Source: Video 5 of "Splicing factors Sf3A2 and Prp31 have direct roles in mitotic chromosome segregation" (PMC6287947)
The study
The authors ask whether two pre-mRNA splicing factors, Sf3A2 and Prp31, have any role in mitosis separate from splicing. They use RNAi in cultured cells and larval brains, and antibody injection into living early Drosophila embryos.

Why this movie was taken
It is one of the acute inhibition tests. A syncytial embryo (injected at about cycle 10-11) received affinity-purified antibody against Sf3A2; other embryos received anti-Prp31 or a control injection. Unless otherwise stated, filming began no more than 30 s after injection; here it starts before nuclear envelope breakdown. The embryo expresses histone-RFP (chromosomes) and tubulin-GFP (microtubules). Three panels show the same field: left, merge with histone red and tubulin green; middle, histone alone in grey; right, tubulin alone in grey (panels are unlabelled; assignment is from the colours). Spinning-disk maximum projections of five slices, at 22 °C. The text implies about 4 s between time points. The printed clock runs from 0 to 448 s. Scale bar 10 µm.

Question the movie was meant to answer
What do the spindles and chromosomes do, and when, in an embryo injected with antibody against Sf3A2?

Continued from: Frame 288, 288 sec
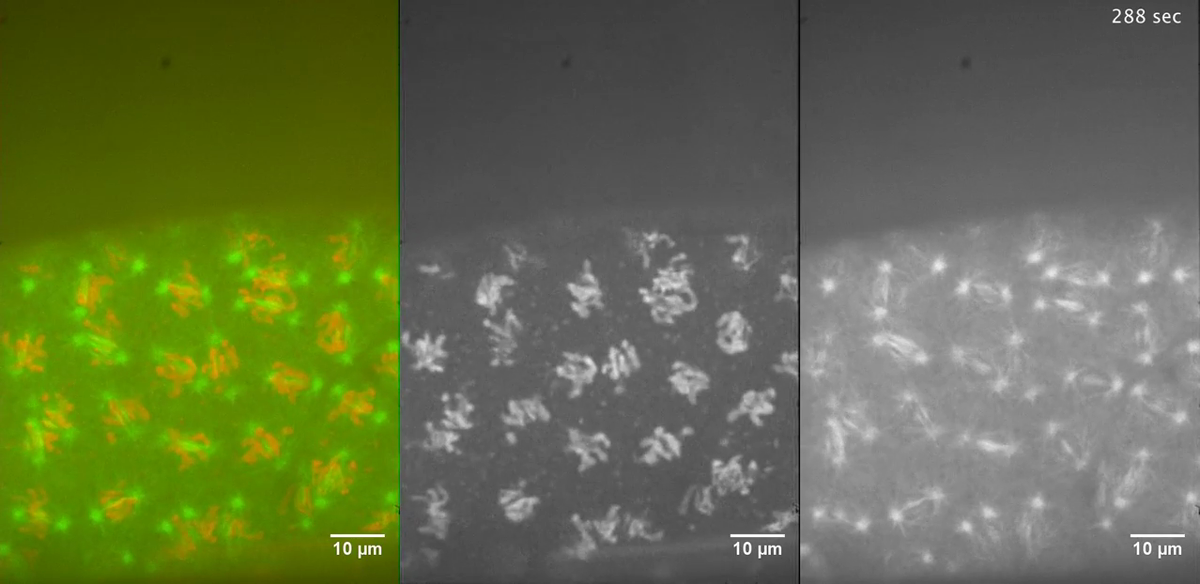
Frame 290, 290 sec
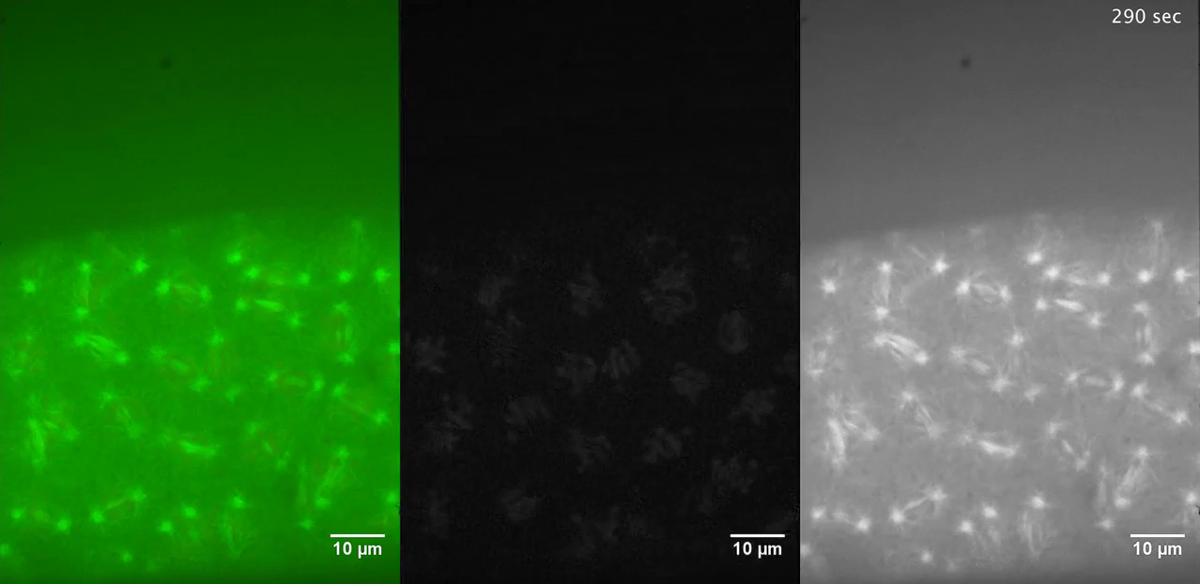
The spindles keep thinning while the poles stay put. Over these two seconds they remain bipolar, with the same centrosome spacing and distinct polar asters, so neither anaphase elongation nor collapse has begun. The bundles between the poles are still visible but carry slightly less tubulin-GFP than at 288 s, in line with the slow decline over the preceding 40 seconds rather than with a new event.

The chromosomes have almost certainly not changed. Histone-RFP drops in every set at once, as in the missed exposure at 146 s, while faint remnants keep the positions and broad outlines of the sets seen at 288 s. Decondensation or histone loss could not happen so fast and uniformly while the poles stay undisturbed. Alignment and sister separation cannot be judged from this signal.

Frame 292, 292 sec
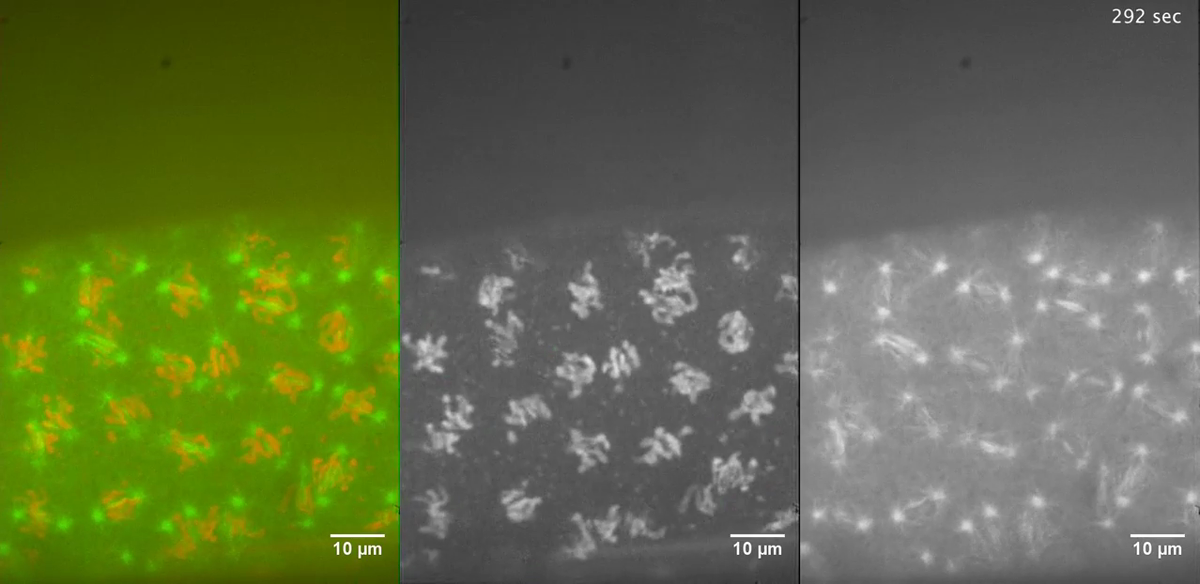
The chromosomes are still condensed and unseparated, about 245 seconds after envelope opening. Histone-RFP returns in every set at once, with the rods and outlines seen at 288 s, which confirms that the drop at 290 s was a missed exposure. Even the small chromatin body just outside one set has kept its place.

The clear view allows a check for sister separation. One large set looks split into two lobes, but two neighboring spindles run side by side there, so the lobes are probably two crowded chromosome sets rather than anaphase groups. Other sets have rods lying side by side along the spindle axis, or surrounding a small gap. The parallel rods could be sister arms that have loosened and been drawn lengthwise without parting, while the gaps could mark where chromosomes lie around a central bundle; a projection cannot settle this. No set has two masses moving toward opposite poles.

The centrosomes keep their spacing and the bundles stay thin, so the stalled anaphase-like state continues without spindle elongation.

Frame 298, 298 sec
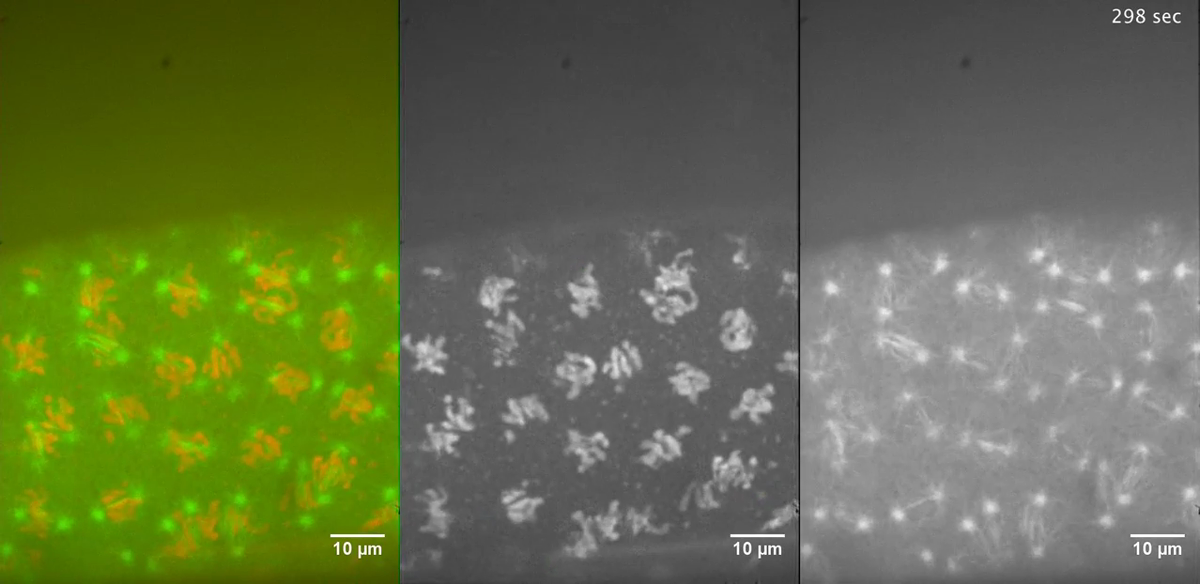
The spindles continue to dissolve around condensed, unseparated chromosomes, about 250 seconds after envelope opening. Tubulin-GFP between the poles is now about a fifth of its level at 236 s, in central as well as marginal spindles, while the compact asters remain. Chromosome sets along the upper embryo margin fade slightly too, so a small focus shift contributes at the curved edge, but the central chromosome sets stay sharp as their fibers weaken. Disassembly is therefore the better explanation for most of the loss.

The rods keep their arrangement in nearly every set, including the ring-like set and the one with several parallel rods. The small chromatin body just outside one set is also still there, now for about ten seconds. No set forms two opposed groups. Whether sister cohesion has been released is unknown, because sisters without pulling forces could stay side by side.

The centrosomes keep nearly the same spacing, so falling microtubule content is not accompanied by elongation.

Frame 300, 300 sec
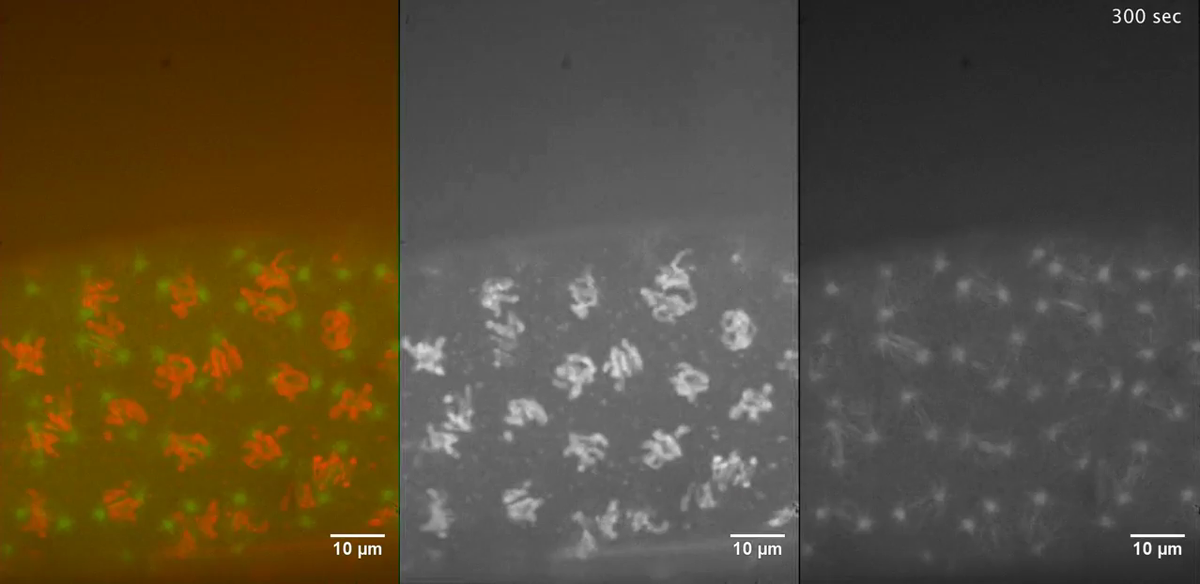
The spindles and chromosomes remain in the same late, unsegregated state, now about 250 seconds after envelope opening. Tubulin-GFP drops everywhere at once, but this is almost certainly a weak exposure rather than sudden microtubule depolymerization: the diffuse cytoplasm dims too, whereas disassembly would return tubulin to that pool. The centrosomes keep their spacing, and the thicker remaining bundles can still be traced between the same poles. Microtubule amount cannot be judged here.

The chromosomes stay condensed, and most rods keep their places. Several sets now show a clearer central gap, while sets along the upper margin fade further, so a small focus shift probably explains both. Because the flanking centrosomes lie roughly in the image plane, these rings are unlikely to be metaphase plates seen end-on. They could be chromosomes lying around the spindle's sides, or sister masses that loosened slightly but stay joined by their arms. No set splits into two opposed groups, so segregation is not visible.

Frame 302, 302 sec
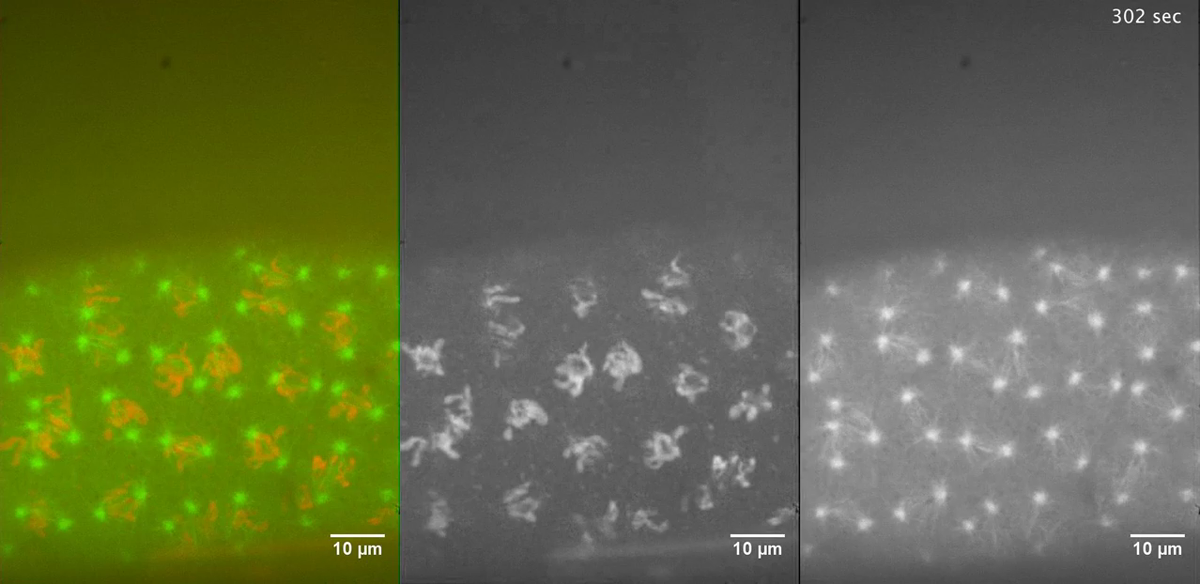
The spindles are nearly spent but their poles persist, and the chromosomes are still unsegregated. Tubulin-GFP recovers in the cytoplasm and at every pole together, confirming that the drop at 300 s was a weak exposure. The centrosomes keep nearly the same spacing, so no spindle has begun to elongate.

The centrosomal asters now stand out sharply, and several rods fade from view, so the optical section has probably moved, most likely toward the apical centrosomes. Average tubulin-GFP midway between the poles is no lower than just before the weak exposure, so this shift mainly changes which fibers are seen. The thin, wispy bundles left here follow a gradual loss that was already far advanced.

The new section also changes the apparent arrangement of some sets: one that showed parallel rods now looks rounded, with rods around its edge. This suggests that the chromosomes are spread through the spindle's depth rather than in compact plates. No set has formed two opposed groups, so sister separation is not visible.

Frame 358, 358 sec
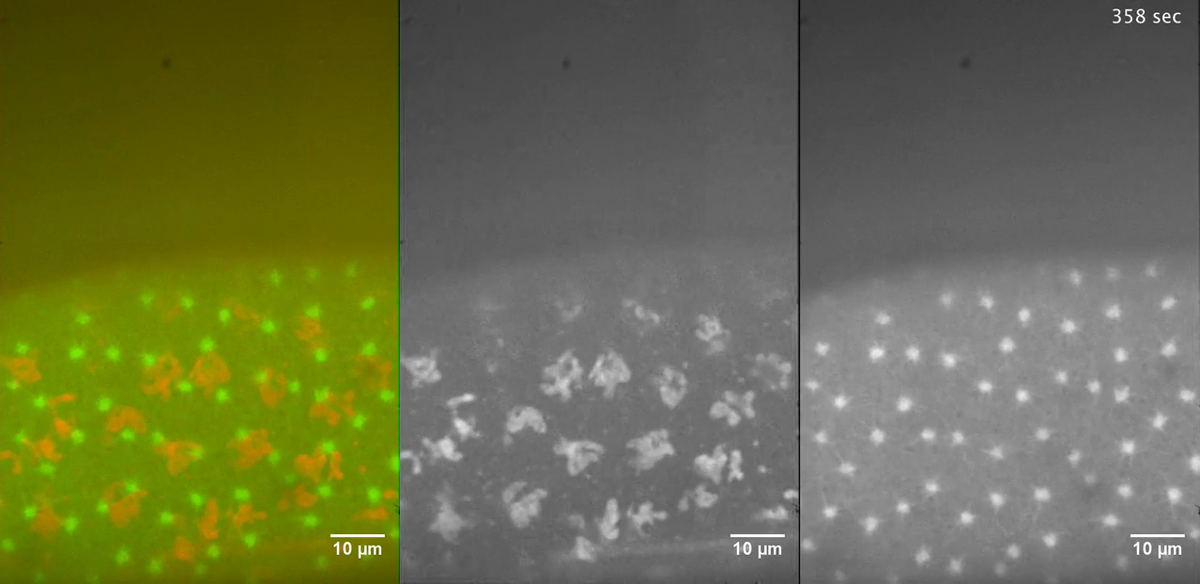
The embryo is very likely leaving mitosis without segregating its chromosomes. The last spindle fibers fade steadily, to less than a tenth of their level at 236 s by about 330 s, and by 358 s most poles keep only a compact aster with short microtubules. Centrosomes do not move apart as in anaphase; paired poles draw slightly closer, from about 9 µm before 290 s to about 8 µm by 330 s, as if the fibers holding them apart had gone.

From about 330 s, the chromosome rods thicken, lose their sharp edges and merge into smooth clumps, and several central gaps fill in. Together these changes suggest falling Cdk1 activity, with spindle disassembly followed by early decondensation. A focus shift probably contributes, since sets along the upper margin fade, but central sets and cytoplasmic histone dots remain visible, so focus alone cannot explain it.

No set forms two opposed groups, about 310 seconds after envelope opening. In the mock-injected embryo from the same study, two sets of daughter nuclei are already rounding up by about 260-280 seconds, so exit here is at most modestly late. Renewed nuclear exclusion of tubulin would be stronger evidence, and it is barely detectable yet.

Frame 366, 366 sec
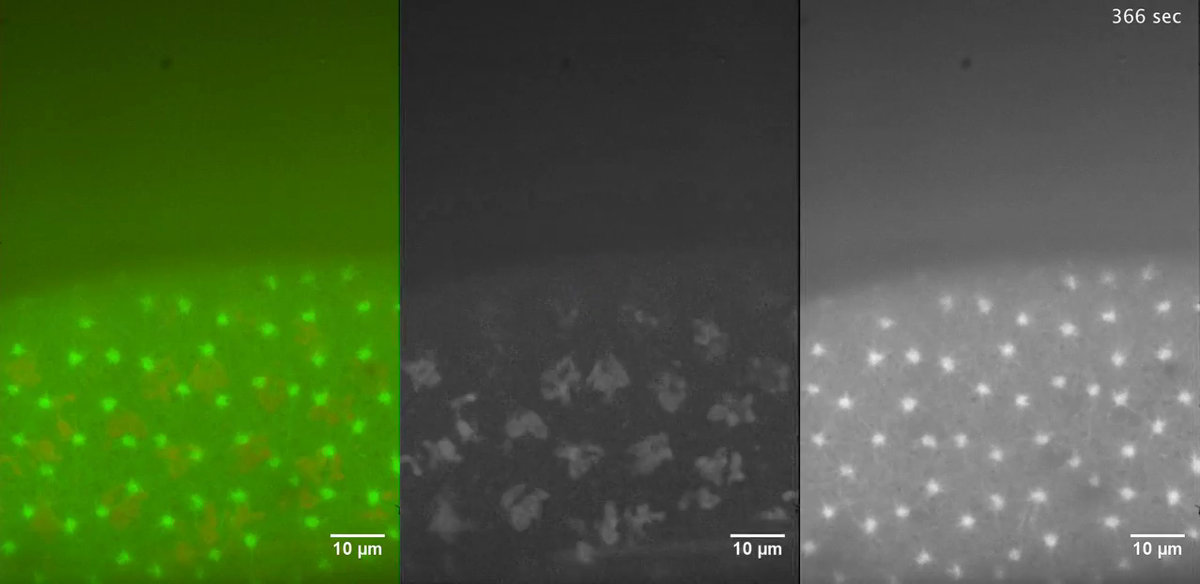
The embryo is probably continuing to leave mitosis without segregating its chromosomes, about 320 seconds after envelope opening. The centrosomes keep their spacing and compact asters, with only a few wispy fibers left between some poles, so the spindles have not regrown and show no anaphase elongation. Tubulin-GFP dims at 360 s and then recovers everywhere together, which makes that drop a weak exposure.

Several chromosome sets now coincide with faint, soft-edged areas of lower tubulin signal, a few already hinted at by 358 s. This could be the first tubulin exclusion as envelopes reassemble around the unsegregated chromatin. However, compact chromatin also displaces tubulin, and loss of spindle fibers would make that easier to see, so mitotic exit is supported but not proven.

Histone-RFP drops in every set at once at 366 s, another weak exposure rather than rapid decondensation. The blunt, merged clumps remain in place as single masses, with no opposed sister groups.

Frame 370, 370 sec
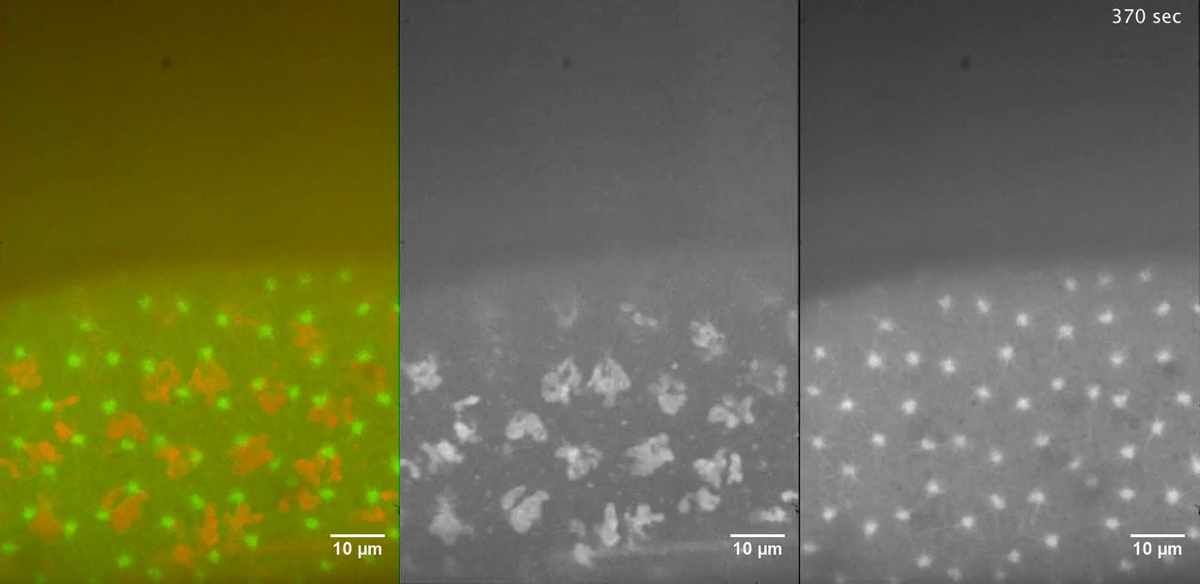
The chromosomes are still unsegregated single masses about 320 seconds after envelope opening, and the embryo probably remains in a slow, early phase of mitotic exit. Histone-RFP, weak at 366 s and weaker still at 368 s, recovers in every set at once with the same outlines, confirming an exposure drop.

The clearer signal shows that decondensation is at most partial. The chromatin forms blunt, merged lobes, but the sets remain irregular, several keep small gaps, and a few rod-like pieces are still distinct. None has rounded into a smooth nucleus. One set has a cleft and another has a short rod beside it, but neither has two matching groups moving toward opposite poles.

The centrosomes keep their spacing and compact asters, with only wispy fibers between a few poles, so the spindles have neither regrown nor elongated. The faint low-tubulin areas have not sharpened into bounded nuclei, leaving envelope reassembly unproven.

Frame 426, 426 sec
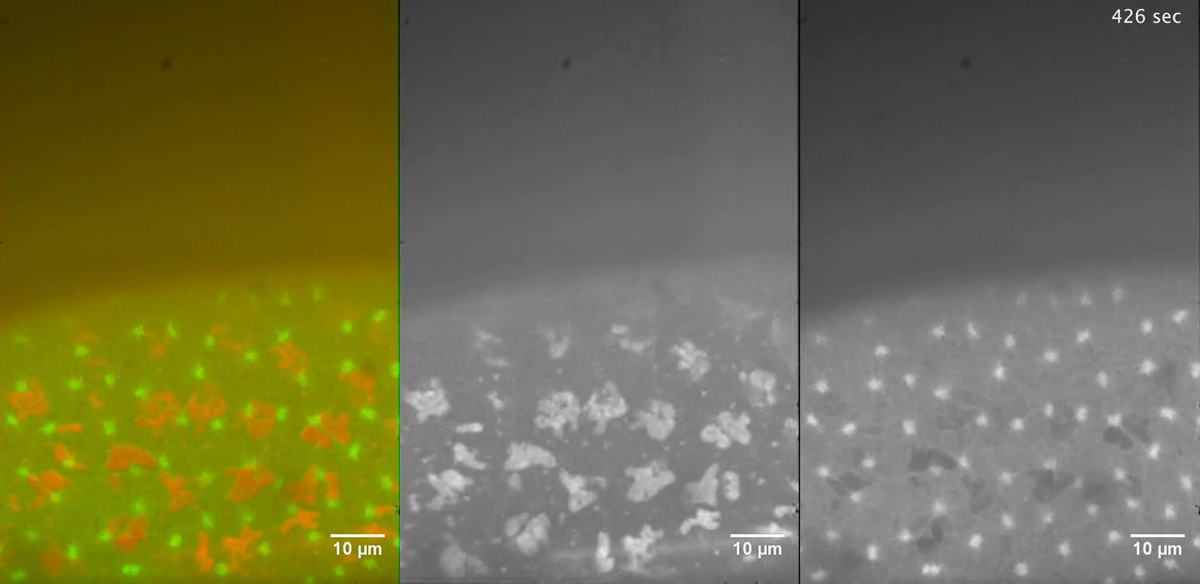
The embryo is very probably completing mitotic exit without segregating its chromosomes, about 380 seconds after envelope opening. The low-tubulin areas, faint at 370 s, deepen steadily, are better bounded from about 388 s and level off near 404 s. By 426 s several match the lobed outlines of single chromatin masses, as expected if envelopes are re-forming directly on unsegregated chromatin and again excluding tubulin. Compact chromatin alone could displace some tubulin. A sudden focus shift at 402 s, which brings back histone dots and marginal sets, sharpens the view, but most of the deepening came before it; not every set shows clear exclusion.

The chromatin becomes smoother and broader, with some gaps filling in, but remains lobed rather than round. Small separate pieces persist beside some sets and could become micronuclei. The centrosomes keep compact asters and roughly constant spacing while few spindle fibers remain. The sisters never parted into two groups, so any checkpoint response did not stop the embryo from leaving mitosis.

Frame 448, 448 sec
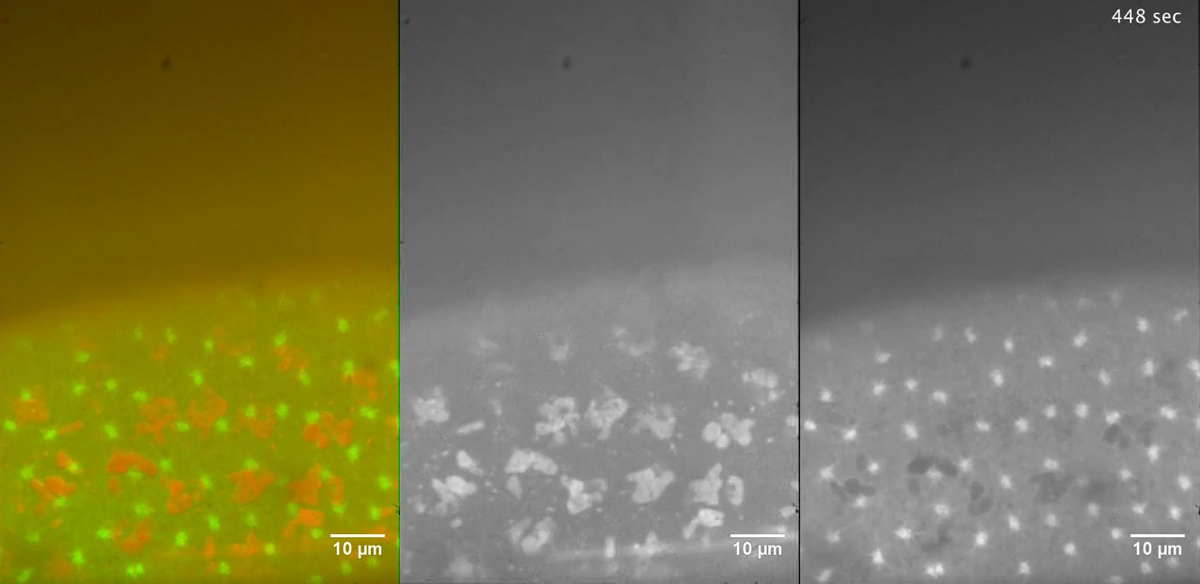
The embryo ends the movie still leaving mitosis without segregation, about 400 seconds after envelope opening. Over these 22 seconds the low-tubulin areas persist, on average no deeper, and keep following the chromatin. Several are made of rounded lobes. Envelopes are therefore probably sealing around individual chromosome clumps, which would give lobed or fragmented nuclei, although no envelope marker confirms this. Chromatin lobes look smoother and blunter, but none has swollen into a round interphase nucleus. Fading along the upper margin is probably another focus shift.

The centrosomes keep compact asters and nearly constant spacing, with no spindle regrowth or elongation. Bipolar assembly thus succeeded; the chromosomes then scattered along the spindles, turned lengthwise as if anaphase had begun, and never parted. A mock-injected embryo from the same study, filmed the same way, completes anaphase and forms round daughter nuclei within 300 seconds, so injection and light alone are unlikely to cause this. Onset within one mitosis favors a direct mitotic role for Sf3A2, probably in kinetochore–microtubule attachment, over lost splicing. Kinetochore markers are needed to test that mechanism.

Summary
In a syncytial embryo, many nuclei share one cytoplasm and enter mitosis together. When envelopes open, paired centrosomes and chromatin build spindles that should align the chromosomes and then part the sisters. After anti-Sf3A2 injection, this embryo built the spindles but did not part the sisters. Chromosomes condensed from about 28-38 s, tubulin entered the nuclei by 48 s, and bipolar spindles stood by 58 s. Until about 110 s the chromosomes were no more ragged than in a mock-injected embryo from the same study, but by 204 s they had scattered further along the spindles. From about 244 s, some 200 seconds after envelope opening, the rods turned parallel to the spindle axis, as at the start of mock anaphase, yet stalled. At the same time spindle fibers began a steady loss, about half by 278 s and nearly complete by 330 s, and the spindles never elongated. Chromosome rods merged from about 330 s, tubulin was increasingly excluded around lobed chromatin from about 370 s, and by 448 s compact asters flanked unsegregated masses. The embryo thus probably tried anaphase somewhat late and left mitosis without segregation. Focus shifts and weak exposures explain several abrupt changes, but not these gradual ones.

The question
The movie answers what the spindles and chromosomes do fairly clearly, but why only partly. Bipolar spindles form (58 s), yet chromosomes scatter (204 s), turn lengthwise without separating (244-288 s), and remain single masses as spindles dissolve (302-358 s) and tubulin is excluded (426-448 s). The mock-injected embryo starts anaphase about 170 seconds after opening and forms round daughter nuclei by 280-300 seconds, so injection or light alone is an unlikely cause. An embryo injected with anti-Prp31 before envelope opening shows a similar stretching without clean separation. Failure within minutes, in an embryo with little transcription, favors a mitotic role for Sf3A2 separate from splicing. Off-target antibody effects remain possible, kinetochores are not marked, and the mock embryo has fewer nuclei in view, probably an earlier cycle, so small timing differences mean little.

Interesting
1. Anaphase seems to be triggered but fails mechanically: rods turn along the spindle axis while fibers vanish (244-330 s). The checkpoint may delay exit only briefly, or weaken or be bypassed. Fairly sure of the turning and fiber loss, unsure whether cohesion was released. Test: follow cyclin B-GFP, Mad2 and a cohesin cleavage reporter, and inject checkpoint-defective *mad2* embryos.

2. Chromosomes scatter along the spindle between 148 and 204 s, when mock sets stay compact. Arm-pushing forces may act while kinetochore attachments are too weak to center chromosomes. Fairly sure of the scatter, unsure of the cause, because projections hide depth. Test: image full stacks with CENP-A and Ndc80 markers, and reduce the chromokinesin Nod.

3. Tubulin is excluded from lobed chromatin, with separate pieces nearby (426-448 s). Envelopes may seal around individual clumps, producing fragmented nuclei or micronuclei. Moderately sure of exclusion, less of envelopes. Test: film lamin and a nuclear import reporter into the next cycle, and see whether these nuclei replicate or drop from the cortex.

